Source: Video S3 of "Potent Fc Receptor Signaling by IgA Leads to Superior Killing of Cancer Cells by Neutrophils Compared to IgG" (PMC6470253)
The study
The authors compare how IgA and IgG antibodies against tumour-cell antigens (CD20, HER2, EGFR) act through Fc receptors on human neutrophils, using lysis assays, binding assays, signalling assays and live-cell imaging.

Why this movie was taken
It is the live-imaging example for the CD20 target. EL4-CD20 cells (the EL4 mouse lymphoma line, retrovirally transduced to express CD20) were loaded with calcein-AM (green, a cytosolic dye that cells with an intact membrane retain). They were mixed in suspension with unstimulated primary human neutrophils from blood (not labelled, seen in transmitted light) and 5 μg/ml anti-CD20 IgA1, at 15 neutrophils per target cell. Single panel, widefield microscope, 20× objective, 37°C and 5% CO2. Imaging began as soon as possible after adding antibody; frames were 30–60 s apart, for up to 2 h (the exact interval and length of this movie are not given). No clock is printed. Scale bar 25 µm.

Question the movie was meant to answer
How do neutrophils and the green target cells behave towards each other in the presence of this antibody, and what becomes of the target cells over time?

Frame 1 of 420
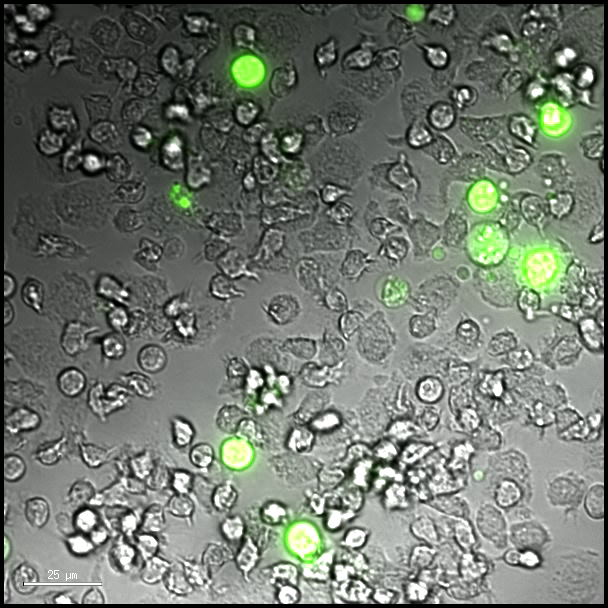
The system is an antibody bridge between two cells. Anti-CD20 IgA1 binds CD20 on the EL4 lymphoma cell through its Fab arms and offers its Fc to FcαRI (CD89) on human neutrophils. In other work, clustering of FcαRI signals through the FcR γ-chain to activate killing, and releases LTB4, which recruits more neutrophils (PMC6448004). Antibody-armed neutrophils also bite off pieces of target membrane (trogocytosis), a step their killing of tumour cells depends on (PMC10742634). Calcein reports target integrity: a cell keeps it while its membrane holds, loses it abruptly on rupture, and could pass some to a neutrophil in a bitten-off fragment.

The neutrophils already look activated or adherent. Many are polarised with pointed ends, others are spread thin, and several dense clusters have formed, although one frame cannot show whether they are migrating. Most EL4-CD20 cells are round and calcein-bright, so their membranes are intact. Some touch neutrophils, including one beside a tight group, while others have few neighbours.

Not all targets are pristine. One is large, paler and mottled, perhaps swollen or stressed. A round, neutrophil-sized cell with patchy calcein stands apart from it, and small calcein-positive bodies and a fragmented remnant lie among the neutrophils. These may be early attack, or damage from loading and handling; only later frames can separate the two.

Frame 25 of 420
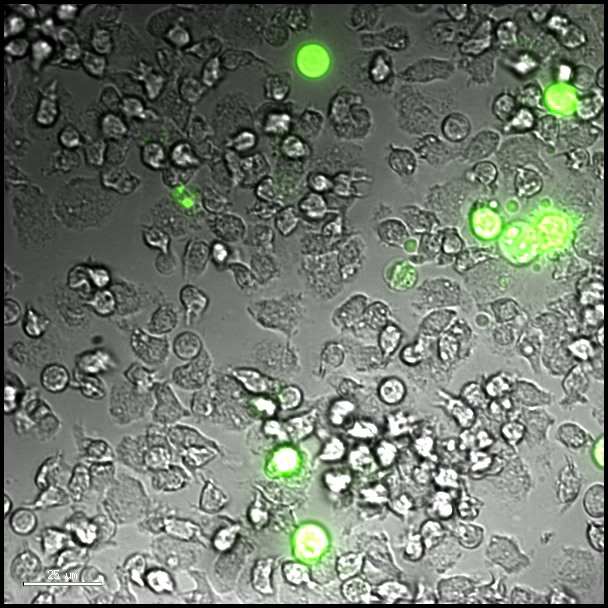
Neutrophils are now moving and pulling on targets, but no followed EL4-CD20 cell has visibly lost its calcein. They change shape and neighbours, one cluster disperses while another grows into a larger, looser aggregate. LTB4 relay could drive this, but the aggregate has no obvious calcein-bright target at its centre, so neutrophil-neutrophil adhesion is equally plausible.

The target beside that aggregate goes from round to angular, then wedge-shaped, then a compact bright body with an uneven rim, while shifting toward the aggregate. The target in the upper cluster becomes bilobed, elongated and angular, then rounder again. Such deformation under neutrophil contact fits actin-driven traction through Fc receptor contacts, perhaps early trogocytosis, though no transferred fragment is clear. A target with few contacts drifts but stays smooth and round.

The pale, mottled cell persists and meets its spiky neighbour, so it is not rapidly lysing. The fragmented remnant also lasts, which favours damage that predates imaging.

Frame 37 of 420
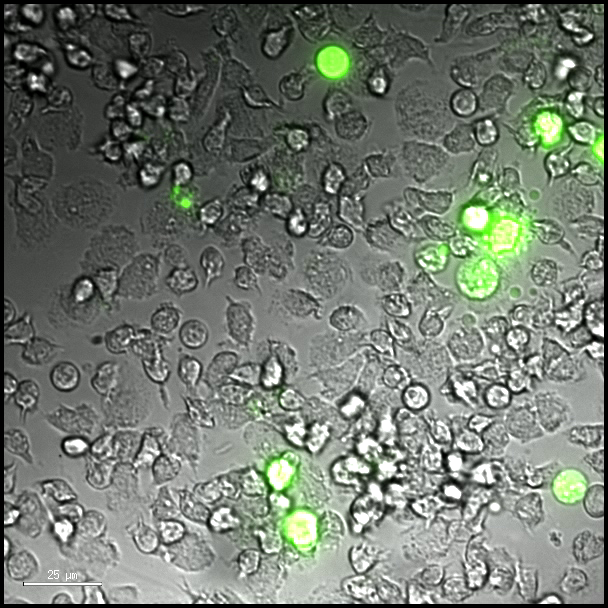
Neutrophils are tightening their hold on individual EL4-CD20 cells, and the targets in contact are losing their shape before they lose calcein. The upper target among several neutrophils goes from smooth and round to angular, then lobed, with a ruffled, spiky neutrophil pressed along its side. Near the large aggregate, two targets draw close with a neutrophil between them, and the lower one, round until now, becomes irregular. The target with few contacts drifts but stays smooth, so the deformation tracks with contact, as expected if FcαRI engagement drives actin-based pulling. Neither deformed cell dims abruptly, so membrane failure has not followed yet.

The pale, mottled cell slides away from its spiky partner, while a brighter target and several neutrophils close in. It remains calcein-positive.

Elsewhere, neutrophils gather over a faint calcein-positive patch, perhaps drawn by debris. Other neutrophils lie over weak specks, but uptake, trogocytosis and simple overlap cannot be separated here.

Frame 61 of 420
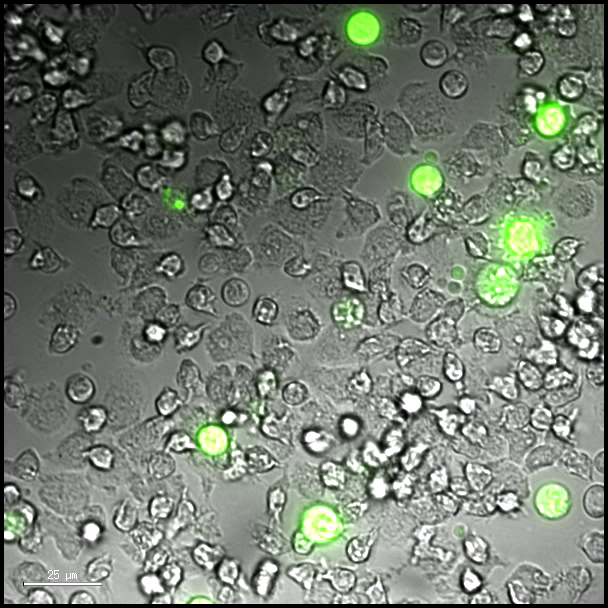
Neutrophil contacts are proving dynamic: EL4-CD20 cells deform, then recover their shape with calcein retained. Of the two neighbouring targets, one moves away from the other and rounds up. The other becomes ruffled before regaining a mostly round body, with neutrophils still against it and a calcein-positive lobe at one contact. The target among upper neutrophils also becomes smooth again. Deformation is therefore not a commitment to rupture; the antibody bridges probably support repeated cycles of actin-driven pulling and release.

The round, neutrophil-sized cell with patchy calcein moves beside the pale, mottled cell and then away again. It already stood apart at the start, so its dye did not come from this contact. It keeps a round outline and never polarises, which fits a small or shrunken target better than a crawling neutrophil, although a neutrophil loaded before imaging remains possible.

The mottled cell and its spiky partner, whose fringe is calcein-positive, are together again and still hold dye. A speckled, target-sized cell enters at the left edge of the field. Meanwhile the large neutrophil aggregate loosens and another forms at the edge, so clustering remains transient.

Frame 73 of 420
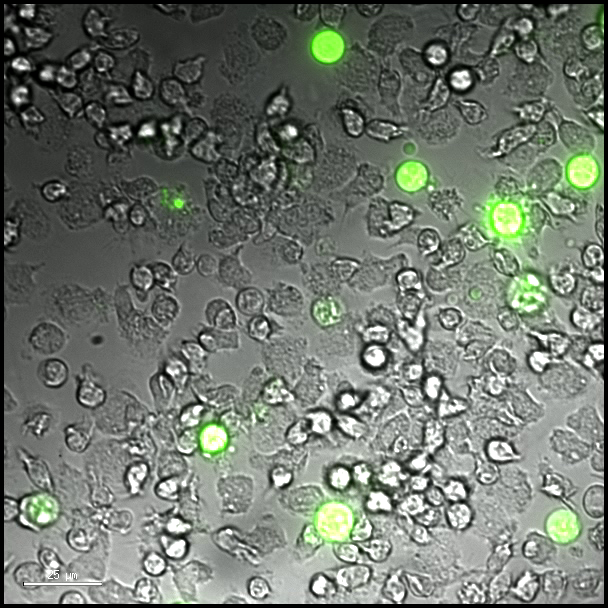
The pale, mottled EL4-CD20 cell looks coarser inside but has not burst. Its finely speckled calcein gathers into bright clumps separated by dark gaps, and it parts from its spiky partner. Vacuoles excluding cytosolic dye, or a fragmenting cytoplasm, would explain this, although a focus change may exaggerate it. It was abnormal from the start, so antibody-driven injury is not proven.

Other targets still retain calcein, so contact has not yet produced clear lysis. The upper target near the field edge leaves its neutrophil group and becomes smooth and round, again showing that engagement can be reversible. The spiky target, by contrast, keeps its compact bright body and ragged calcein-positive fringe as neutrophils press against it; the fringe may be pulled membrane or dye-containing fragments.

Beside the lower target, the former lobe now looks more like a neutrophil-sized neighbour containing patchy calcein. That fits trogocytosis, but overlap or a target fragment remains possible.

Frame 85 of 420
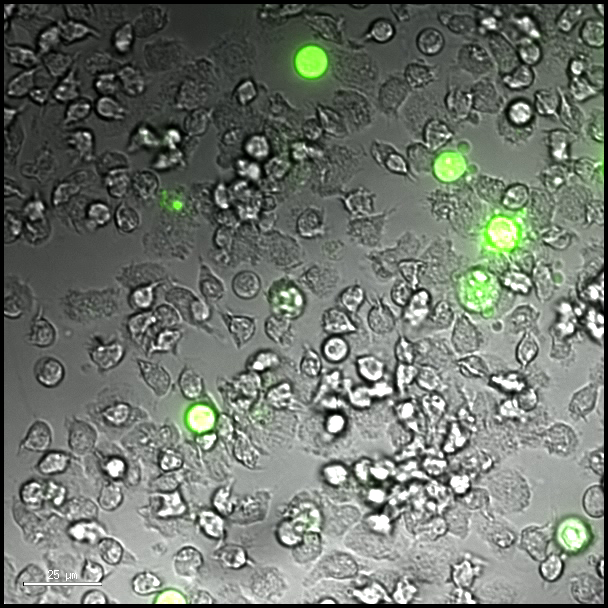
Neutrophils now probably rupture their first target. The bright EL4-CD20 cell beside the large aggregate loses about nine-tenths of its calcein signal from one image to the next, early in the interval. The neutrophils that were pressed against it stay at the site with faint calcein patches. No bright body reappears elsewhere, and it would have had to move about 28 μm or more to leave the field, twice the largest step measured for other targets. So abrupt a loss fits membrane failure under attack, with the patches as bitten-off or residual material; lifting out of focus is less likely but not excluded, because no death dye was used.

At the same step the speckled, target-sized cell near the lower left loses its calcein, and refractile neutrophils stand in its place. It is probably a second lysis, although it lay close enough to the field edge to have slipped out.

Neutrophils gather around the spiky target, whose calcein-positive fringe extends radially and then shortens while its body stays bright. This looks like pulling at several antibody-bridged contacts, still without rupture. The mottled cell regains a round outline and more continuous calcein, and shows a small bud, so focus or rotation probably exaggerated its coarsening. The upper target near the field edge drifts almost out of view, still bright.

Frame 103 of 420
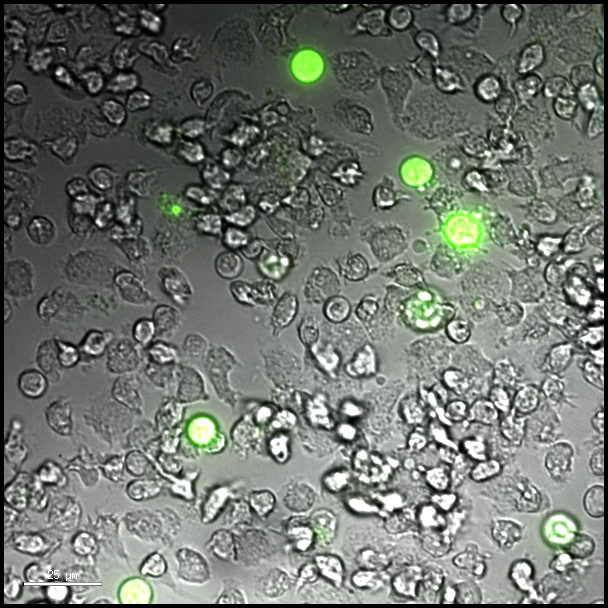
Neutrophils are now working on the two central targets in different ways, but neither has released its dye. Around the spiky EL4-CD20 cell, several spread neutrophils form a rosette, and its calcein-positive fringe breaks into beads lying over them while the body stays bright. Beads beyond the cell edge fit trogocytosis, in which FcαRI contacts pull off cytoplasm-containing membrane pieces that can then reseal, though tethers or blebs remain possible.

The mottled cell separates from this rosette, is briefly round and evenly filled, then coarsens into clumps again as neutrophils press against it. The repeat under contact keeps real injury possible, although focus still contributes.

The lower-central target, once beside the aggregate, stays round with neutrophils moulded around its side and a calcein-positive rim there. Where its bright neighbour disappeared, a faint calcein patch persists on a small neutrophil group and no round body returns, which supports rupture. Another bright target, which had lain at the lower field edge before that loss, enters. The top target, with little contact, remains smooth. Meanwhile the upper neutrophil aggregate grows beside a faint calcein patch as the lower one loosens.

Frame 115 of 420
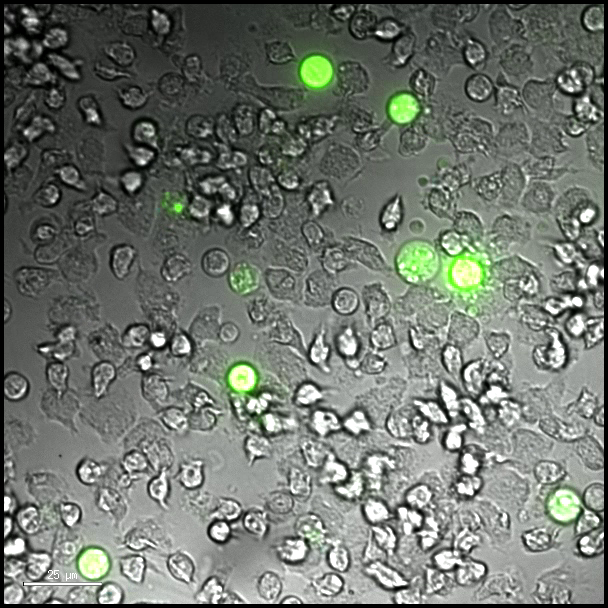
Neutrophils keep reworking their contacts, yet every large EL4-CD20 cell followed here still retains calcein, so this interval adds attachment and possible nibbling but no lysis. The lower-central target leaves the neutrophils moulded around it and shifts beside another cluster, its body bright and round. Weak calcein lies over those neutrophils, fitting transferred fragments, although overlap remains possible.

The spiky target keeps its compact bright body within a halo of beads, some over adjoining spread neutrophils. A granular neutrophil now sits against it, with faint calcein at its edge. Repeated FcαRI-driven pulling could shed such pieces while the remaining membrane reseals.

The mottled cell approaches this group and its calcein clumps give way to a rounder, finely speckled fill. That second reversal weakens the case for progressive injury; the lower-right target's shifting internal pattern also suggests focus or rotation contributes. The neutrophil-sized patchy cell likewise becomes finely speckled, so its identity remains unsettled. The upper-right target, which earlier sat beside the spiky one, drifts away from the rosette, still smooth and bright.

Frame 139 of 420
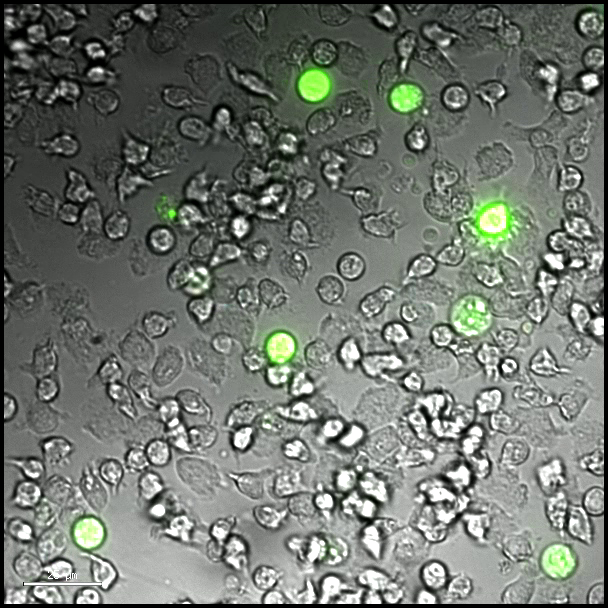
Neutrophil contacts remain reversible, and all the large EL4-CD20 cells followed still hold calcein, so there is no new target-cell lysis. The mottled and spiky targets press together, then separate. The spiky one keeps its bright body but becomes angular inside its ragged fringe, suggesting uneven, probably actin-driven pulling at neutrophil contacts. The mottled cell again shows coarse clumps with dark gaps; this repeated reversal fits vacuoles seen at changing focus or rotation better than steady collapse.

The clearest change is in the neutrophil-sized patchy cell. It stays separate for most of the interval, then its calcein appears as weaker streaks within a tight neutrophil pair. It may have been engulfed, covered or made leaky, or may itself be a dye-carrying neutrophil joining another.

The upper-right target becomes speckled, with a small calcein-positive body beside its edge, perhaps a bleb or nibbled fragment. The lower-central target shifts with neutrophils still attached beneath it and remains bright, so prolonged engagement has not yet ruptured it.

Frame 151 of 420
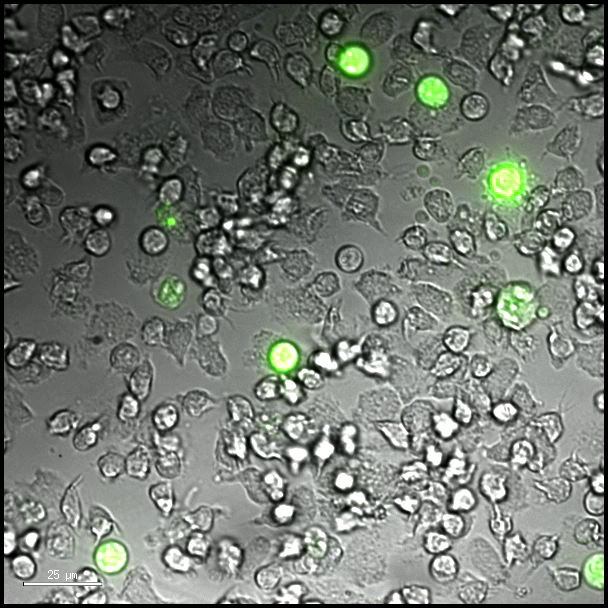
Calcein still marks every followed EL4-CD20 cell, so neutrophil contact again produces reshaping and perhaps fragment loss, without rupture. The spiky target goes from angular to round early in the interval and stays round, consistent with local traction easing. Its ring of calcein-positive beads persists even where no neutrophil clearly presses against it, so many beads are probably still tethered to the target or are blebs, rather than material already swallowed.

The mottled cell gains a lumpier outline as a granular neutrophil settles against one side. A small calcein-positive body first touches its opposite edge, then sits just apart as a round vesicle; it may be a shed bleb, but a similar body was already nearby.

The neutrophil-sized patchy cell separates from its neighbours with its calcein retained, so my suggestion that it had been engulfed or made leaky now looks wrong; overlap is likelier. The lower neutrophil clusters loosen, and the lower-central target stays bright among its attached neutrophils.

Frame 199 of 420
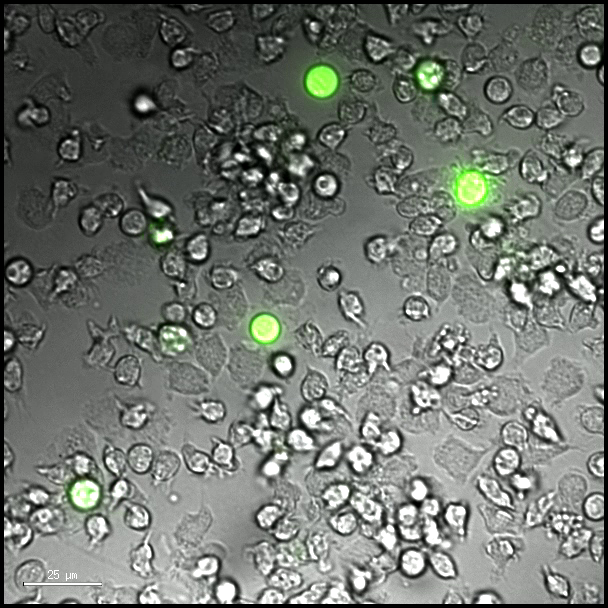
Neutrophils now dismantle the mottled EL4-CD20 cell, the most completely recorded target loss so far. It stays large and coarsely clumped until neutrophils crowd it mid-interval. Its calcein signal then falls by more than half from one image to the next, and over the following images its outline breaks up, until only faint specks remain within a tight cluster at that site. Sudden leakage from an already weakened membrane, followed by tearing up of the remains, would explain this sequence. Its early abnormality still means the antibody may not be the sole cause.

The upper-right target's even calcein becomes speckled, then clumps in a smaller-looking body with neutrophils against it; traction, overlying cells or injury could explain this, and it still holds dye. The old fragmented remnant has hardly moved since the first frame. Its compact spot now appears brighter because a refractile neutrophil has come to sit over it, perhaps taking it up. Neutrophils also surround the lower-left target, the one that entered from the field edge, and its dye becomes uneven.

By contrast, the lower-central target separates from its neutrophils still round and bright, and the spiky target keeps its bright body within radial, calcein-positive strands. Neutrophil attack is therefore selective.

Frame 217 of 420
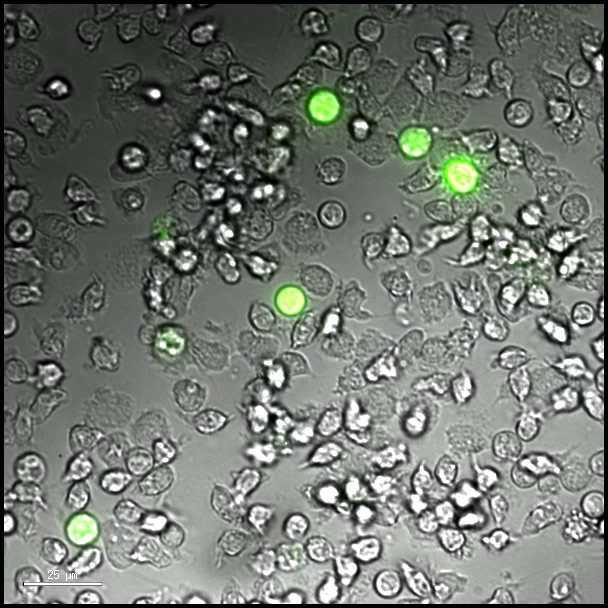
The surviving EL4-CD20 cells are withstanding contact, and no followed target loses its calcein here. The upper-right target leaves its neutrophils and drifts toward the spiky one, and as it detaches its clumped calcein becomes an almost even fill in a smooth, round body. The lower-left target likewise goes from uneven, with neutrophils packed around it, to rounder and more uniform once they loosen. Overlying neutrophils, reversible deformation or focus could therefore have made both cells' dye look clumped.

The mottled cell's loss holds up: no round body reappears, and only faint calcein specks remain across its neutrophil cluster, probably as bitten-off or residual material. The old remnant's compact spot looks concentrated while a refractile neutrophil lies over it, then appears as weaker, scattered specks at the same place when that neutrophil shifts aside. The debris itself therefore probably stayed put and was not carried off.

Neutrophils still surround the spiky target, whose body stays bright within its radial fringe.

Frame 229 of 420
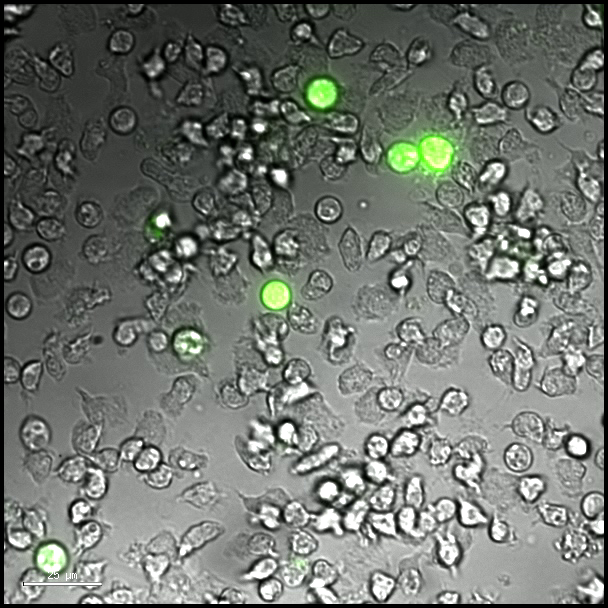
The EL4-CD20 cells hold their calcein through another round of contact, so this interval adds attachment but no lysis. The upper-right target reaches the spiky target early, and the two then stay pressed together. Thin, spread neutrophils lie around the pair and may tether both; bivalent IgA1 linking CD20 on the two targets, or chance contact, is also possible. The spiky cell's body becomes broader and less compact, and its long radial fringe gives way to short strands and beads. Relaxed traction or early swelling could explain this, though a focus shift would look similar.

The top target meets neutrophils along its lower side, where its calcein looks uneven, then separates smooth and bright. The lower-central target remains round; the lower-left one turns patchy again.

Neutrophils pack tightly around the mottled cell's faint remnants, perhaps clearing debris. A refractile neutrophil again covers the old, nearly stationary remnant, so its specks look compact once more; this is a neutrophil revisiting debris and not a change in the debris itself.

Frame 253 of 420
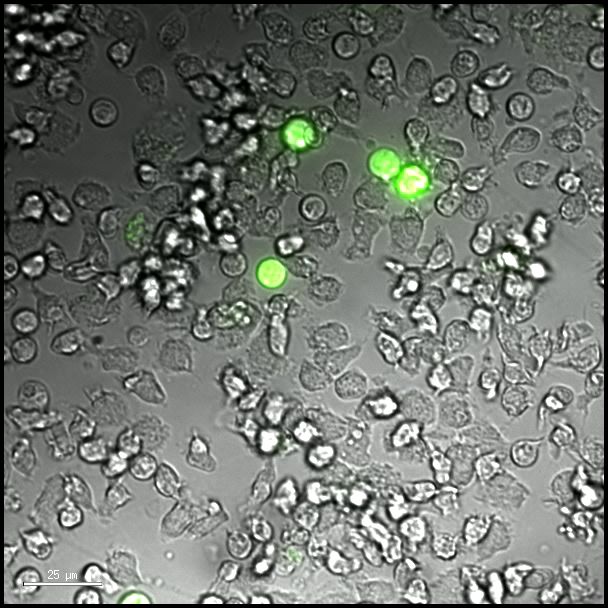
Neutrophils capture the small patchy cell and it loses most of its calcein signal. Still round, it moves close to the lower-central target with neutrophils against it. By the last image its peak calcein signal has fallen by about 70%, and several weak spots lie along a flattened, elongated profile in its place. It was round and unpolarised until this moment, so a small or shrunken target that ruptured on capture, with pieces then spread among its captors, fits best. A dye-loaded neutrophil that suddenly flattened remains possible.

The old remnant now appears as specks across a thin, spread profile. It has barely moved for a long time, so it is probably debris anchored on or held by a stationary cell.

The upper-right and spiky targets pivot around each other without separating in this interval. A small calcein-negative sphere stays beside the upper-right target as it turns, probably an attached, dye-poor bleb. The spiky target ends smaller and unevenly bright with a shorter fringe as neutrophils surround it; contraction, traction or focus could explain this.

The top target stays smooth until a neutrophil presses into or over its side in the last frame. The lower-left target slips out of the field with calcein retained, so its disappearance is not lysis.

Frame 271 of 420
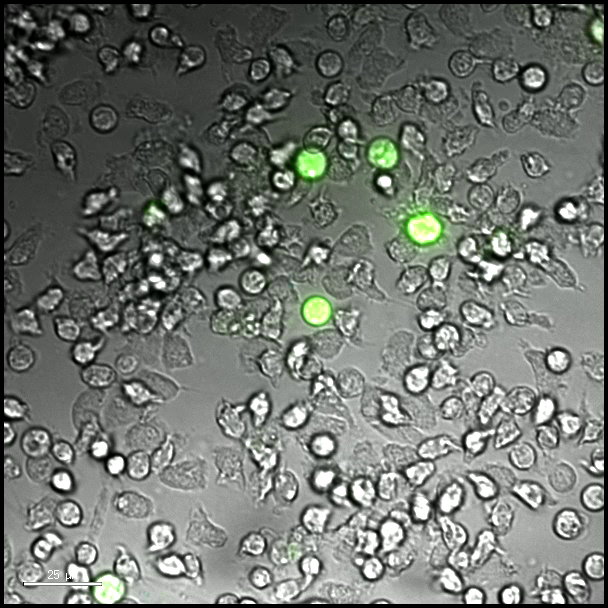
The pair of EL4-CD20 cells comes apart early with both bodies calcein-bright, so antibody-supported adhesion here is reversible. The upper-right target then moves toward the top target. By the end, neutrophils lie between and against these two, and the upper-right cell's nearly even calcein has become mottled with darker patches. Vacuoles or early injury could explain this, but the same cell has recovered an even fill before.

The spiky target stays bright, and its fringe lengthens again on one side after the separation. The overlying neutrophil leaves the side of the top target and later a cell overlaps its upper edge, without calcein loss.

The remains of the small patchy cell spread further: its calcein spots lie across two or three adjoining flattened cells, which touch the lower-central target and then join other neutrophils with weaker signal. That is how torn material shared among captors would look, although separate uptake by each cell cannot be resolved. The lower-central target moves away round and bright, so this contact was not lethal. The lower-left target re-enters still calcein-positive, confirming it had not lysed.

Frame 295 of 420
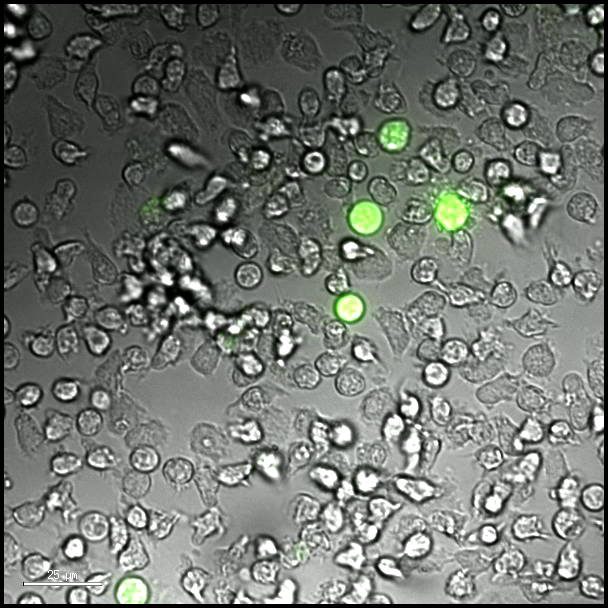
Neutrophils capture EL4-CD20 cells and release them again, and no followed target loses its calcein. The top target is wrapped early by several neutrophils, which split its dye into lobes around dark gaps. It then slips free, uneven at first and finally smooth and evenly filled. The upper-right target is nearly even for part of that time, is then covered by bright, refractile cells, and emerges mottled but calcein-positive. Its mottling therefore comes and goes, which weakens my suggestion of early injury and favours overlying neutrophils, traction or focus.

The spiky target is dented late by neutrophils pressing on one side, then regains a mostly round body with a beaded radial fringe. Renewed FcαRI-driven pulling probably draws out these strands while the membrane stays sealed enough to hold dye.

A neutrophil attaches to the lower-central target, which stays round and bright. Nearby, the large aggregate compacts. It has no calcein-bright target inside, but the old stationary remnant lies at one edge and the faint remains of the small patchy cell at another, so attraction to target debris is as plausible as neutrophil-neutrophil adhesion.

